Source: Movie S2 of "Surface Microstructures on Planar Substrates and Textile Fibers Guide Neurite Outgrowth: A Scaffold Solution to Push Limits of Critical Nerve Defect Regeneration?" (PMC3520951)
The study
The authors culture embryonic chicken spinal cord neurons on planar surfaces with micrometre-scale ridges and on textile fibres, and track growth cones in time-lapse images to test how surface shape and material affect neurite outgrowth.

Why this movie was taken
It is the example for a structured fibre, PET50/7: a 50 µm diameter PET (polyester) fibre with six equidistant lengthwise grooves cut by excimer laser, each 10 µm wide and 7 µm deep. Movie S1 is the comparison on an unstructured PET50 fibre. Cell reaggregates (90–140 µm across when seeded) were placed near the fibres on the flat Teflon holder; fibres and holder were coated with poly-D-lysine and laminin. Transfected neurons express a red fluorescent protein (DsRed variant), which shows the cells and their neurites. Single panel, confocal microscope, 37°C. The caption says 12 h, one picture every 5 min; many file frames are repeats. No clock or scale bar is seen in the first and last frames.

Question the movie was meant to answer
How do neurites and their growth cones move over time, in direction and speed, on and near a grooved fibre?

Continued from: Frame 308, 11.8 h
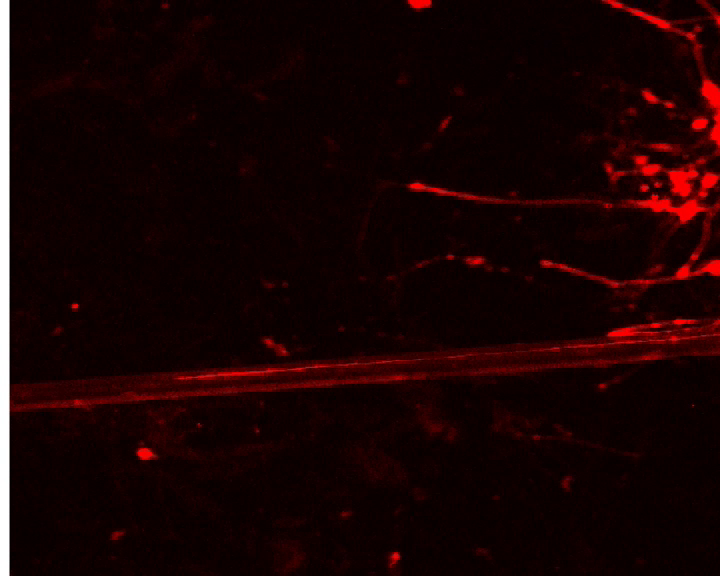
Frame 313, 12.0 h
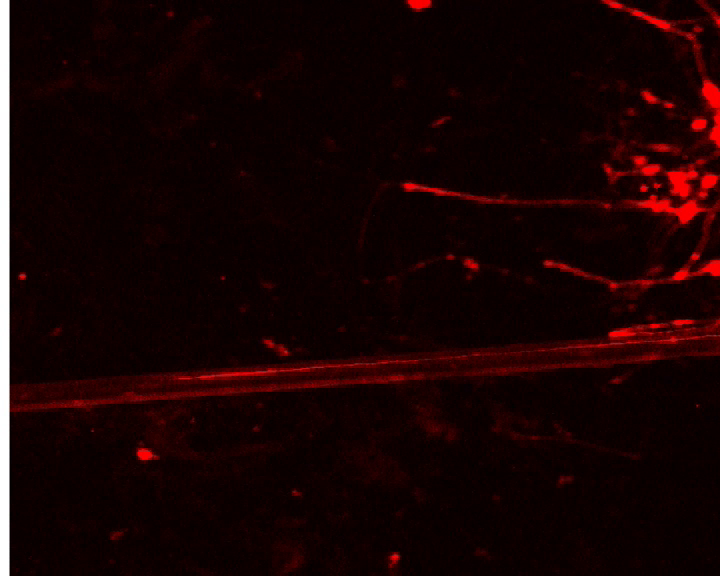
The leading growth cone on the grooved fibre stops withdrawing and stays put, so grip and shaft tension have probably come back into balance. By my running estimates it ends roughly 840 µm ahead of its start, near 70 µm/h net, with pauses and one retreat but no turn. That is the lengthwise guidance expected from groove walls, but this fibre alone cannot separate it from curvature.

On the flat holder, the thick neurite gains 10-15 µm and stops short of the upper neurite's bend, leaving the shaft-following test unresolved. The upper neurite's outer arm still shows as a faint arc but stays shorter than before, so part of it has probably retracted. The bright body on the beaded neurite's path compacts, with its small companion speck again distinct on the side toward the fibre. Beyond the fibre, the re-extending neurite holds its new shaft. The small tip that left the fibre jumps back another 25-30 µm between successive pictures, then holds, probably because its adhesion gave way under tension.

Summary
Spinal cord neurons extend neurites over laminin by growth-cone traction. DsRed shows their shape, while the adhesion and cytoskeletal steps behind it come from other work (PMC10376711). On the grooved fibre, the leading growth cone advances along the axis from 0 to about 10.5 h, with early pauses, then a steadier run of mostly 80-110 µm/h. It then nearly stops, withdraws about 30 µm between 11.0 and 11.7 h, and holds. Its net gain is about 840 µm, near 70 µm/h, if the glowing band is the full 50 µm fibre. The file holds only about 100 distinct pictures, not the 145 that 12 h at 5 min implies; if each step is 5 min, all speeds are about 45% higher. Two other aligned neurites near the fibre's edge gain much less.

On the flat holder, directions vary. The hooked neurite reshapes, with little net gain after about 6.7 h. The upper neurite bends toward the fibre at 4.7 h, straightens by 5.3 h, turns again by 8.3 h, and its outer arm shortens after 10.1 h. The neurite beyond the fibre turns, splays, slips back, then re-extends from about 10.7 h. A faint neurite (4.0-5.7 h) and a later one near it grow fast and nearly parallel to the fibre. From about 7.5 h, a thick neurite leaves the cluster along the upper neurite's shaft.

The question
The movie answers it partly. On the fibre, one growth cone keeps its direction while its speed varies, and even its retreat is along the axis (11.8 h). Its shaft stays within about 2-3 µm of one line along the fibre, on a darker lengthwise stripe in the fibre's glow. That stripe may be a groove, though the image does not identify it. Flat-surface neurites turn, kink and stall more (4.7, 7.1 and 9.6 h), but some grow straight and as fast, so the grooves do not clearly increase speed. On the unstructured fibre of Movie S1, the leading neurite gains less than half as much, stalls from about 3 to 5 h where it meets a faint curved structure, then turns some 30 µm sideways and follows it. Its direction is thus less steady, as expected without groove walls, but that contact could explain the turn and each movie offers one leading neurite. Deeper features also guided neurites more faithfully in other neurons (PMC10993768). No consistent attraction toward the fibre appears, and one small growth cone leaves its edge (8.8-11.7 h).

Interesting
First, the thick neurite follows the upper neurite's faint shaft to just short of its bend by 12.0 h, and the newer neurite near the fibre takes nearly the line of the earlier faint one (7.1 h). This suggests fasciculation, with moderate confidence, since a shared laminin path would look similar. Blocking L1-family adhesion molecules, or imaging past the bend, would test it.

Second, a bright body appears abruptly at about 0.4 h, meets the hooked neurite, then travels some 165 µm (3.2-4.7 h), and the beaded neurite later reaches it (9.6 h). It is probably a settled, migrating cell rather than a growth cone, with moderate confidence. A nuclear label would decide.

Third, flat-surface shafts shift and straighten, and the upper neurite's bend slides toward the cluster (8.8 and 9.6 h). Tension on weakly anchored shafts is likely, with moderate confidence, and groove walls might resist such sideways slippage. Laser-cutting shafts on flat and grooved surfaces and measuring recoil would test both ideas.

